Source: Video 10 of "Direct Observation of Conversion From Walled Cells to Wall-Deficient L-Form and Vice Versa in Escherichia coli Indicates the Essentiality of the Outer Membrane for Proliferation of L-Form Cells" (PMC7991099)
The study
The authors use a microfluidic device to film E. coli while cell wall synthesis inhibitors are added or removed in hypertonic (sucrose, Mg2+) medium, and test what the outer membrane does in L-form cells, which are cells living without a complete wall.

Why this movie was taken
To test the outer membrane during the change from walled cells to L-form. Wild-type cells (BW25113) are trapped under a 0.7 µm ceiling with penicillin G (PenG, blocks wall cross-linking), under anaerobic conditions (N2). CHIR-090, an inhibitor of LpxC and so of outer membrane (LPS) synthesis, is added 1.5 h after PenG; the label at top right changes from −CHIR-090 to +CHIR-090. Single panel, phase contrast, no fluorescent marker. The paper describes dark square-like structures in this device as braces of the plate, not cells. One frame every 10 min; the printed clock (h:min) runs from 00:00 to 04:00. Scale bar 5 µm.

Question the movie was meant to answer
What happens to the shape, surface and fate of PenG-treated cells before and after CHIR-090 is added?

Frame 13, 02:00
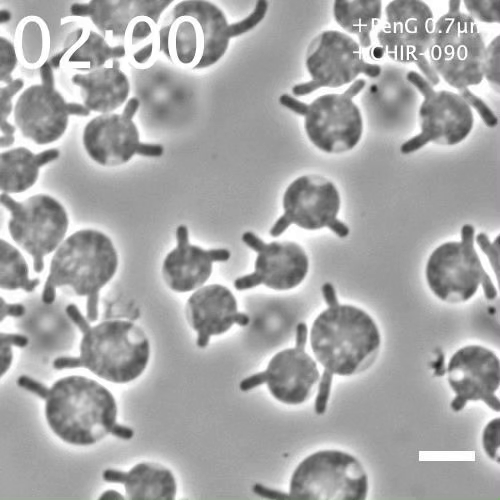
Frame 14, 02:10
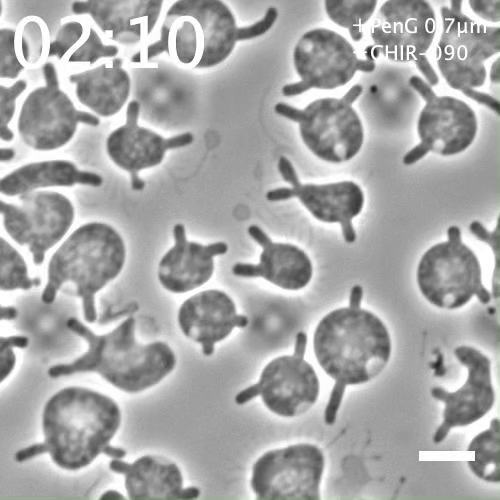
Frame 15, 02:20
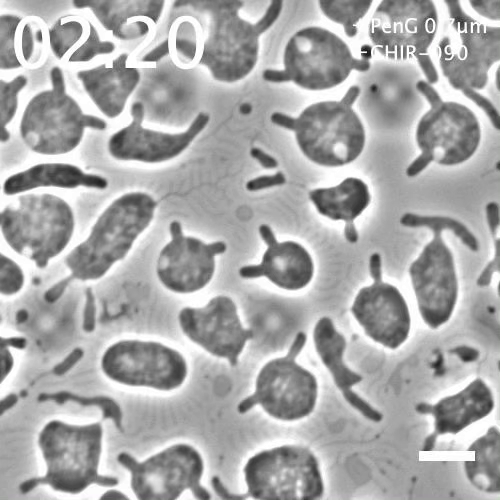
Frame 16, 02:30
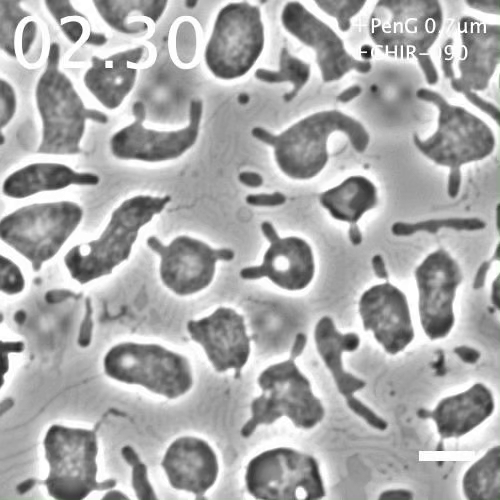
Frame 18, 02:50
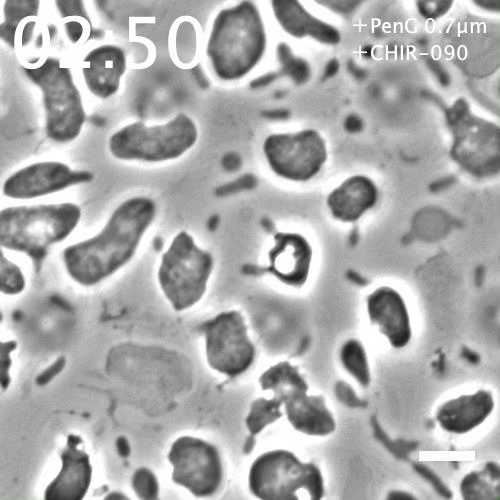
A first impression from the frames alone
When the round bodies split, each piece keeps one old rod arm. Seen: the longest rod's body (arms about 7 µm apart at 02:10) becomes an angular ovoid with one arm and a narrow mass with the other by 02:20. A second round cell appears to split by 02:30 with one arm on each piece. Known: L-form division is usually described as irregular and driven by excess membrane. Inference: the two old-wall caps may set the fission plane by anchoring opposite ends of the soft body, so division would keep a memory of the two old poles without a septum. Only two cases were seen, at 10-min sampling, and cytoplasmic separation is unproven.

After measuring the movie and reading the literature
Splitting cells do not share out old ends
When swollen, wall-weakened bacteria split, only 2 of the 7 clear splits I could follow left one old rod end on each piece; in the other 5 both ends stayed on one piece, so one end per daughter is not a rule.

The tests that would show a cause (old-wall label, cytoplasmic marker, faster frames, FtsZ depletion) cannot be run on these movies. What can be counted goes against the rule: of 7 clear splits of two-armed cells, 2 left one arm on each piece and 5 left both on one piece.

Penicillin makes each rod bulge from its middle, so the cell becomes a soft ball carrying two stiff old rod ends as arms. The first reader proposed that each piece keeps one arm because the old ends set the cut.

The first example is real. Between 02:10 and 02:20 the longest cell goes from one body of 4776 px to pieces of 2857 and 2015 px, 102% of the parent, one arm on each. The larger piece loses its arm by 02:40. The second example is not a split: the cell is one crumpled object at 02:30 and then collapses.

In the same field, another cell splits into a piece of 1102 px with both ends and a piece of 2726 px with none. A right-edge cell drops a small armless fragment and keeps both arms. A bottom cell probably splits one arm each, but it runs out of frame. Two other cells shed both arms.

Without CHIR-090 both outcomes occur too. Video 9 has one split of each kind, and its one-arm-each pieces later appear to rejoin. My first draft missed these. Video 2 has one split with both arms on one piece, and so does Video 4 with another wall inhibitor. Videos 1 and 6 gave none that I could score. Cells were chosen by eye, so the count is not a rate.

One-arm-each splits need no mechanism. A random cut of a disc gives them in 37 to 63% of draws for arms 90 to 174 degrees apart, and in more if cuts pass through the centre. Two of seven is too few to exclude a bias in either direction.

The paper already says that L-forms divide at random positions and that the ears come off with CHIR-090; Figure 5D skips the split. A later paper finds L-form division largely independent of the Z ring. My reading, about 80% likely, is irregular splitting plus arm shedding. What is left as new is only the small count. A tendency for both ends to stay together, perhaps through residual central wall, is untested and contradicted by two splits.

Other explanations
(1) Old ends set the cut so each piece keeps one, as a rule: about 2%. For: A, the Video 9 case, probably the bottom cell. Against: 5 of 7 clear splits, and A's larger piece loses its arm. (2) A weak bias toward 1+1: about 8%; 2 of 7 gives no support and cannot exclude it. (3) Bias toward keeping both ends together through residual central wall: about 10%. For: 5 of 7, and the paper's residual HADA label on the central-cylinder part. Against: A, the Video 9 1+1 case, single-arm shedding; 2+0 also arises whenever a small lobe buds off, as at the right edge. (4) Drug-induced rupture in place of division: contributes in the main movie (B collapses; most bodies fade or turn bright-haloed) but cannot explain splits without CHIR-090. (5) Mis-tracking over 10 min: under 5% for A and C, higher for the Video 9 and bottom cells.

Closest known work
PMC7991099 (source, opened) is nearest: random division positions and ears coming off with CHIR-090. It does not count which piece gets which end; what is left as new is only the small count, 2 of 7. PMC11589767 (opened by keyword): E. coli L-forms divide without FtsZ; division coincided with the Z ring in 9.5% (16/169); no clear poles in ameboid L-forms. Same kind of division; old-end inheritance not found in the passages read. PMC7434903 and PMC4510147 (abstracts only): L-form division from excess surface over volume, and geometry effects in B. subtilis. Searches in checks found no score of old-end inheritance.

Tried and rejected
My first draft said that Video 9 had no scorable split; a closer crop shows one 1+1 and one 2+0, and that claim is withdrawn. Areas of B and C at 02:10 are unusable because the masks merged neighbours. The free-fragment counter was too loose. Not scored: the cell at x~300 y~200 (three projections); the lower-left cell at x~85 y~405, which keeps both arms beside a thin strand that may be debris; the cell at x~95 y~355, whose lost arms could not all be followed; a possible second Video 4 cell. The random-cut figures are a disc model, not a measured null.

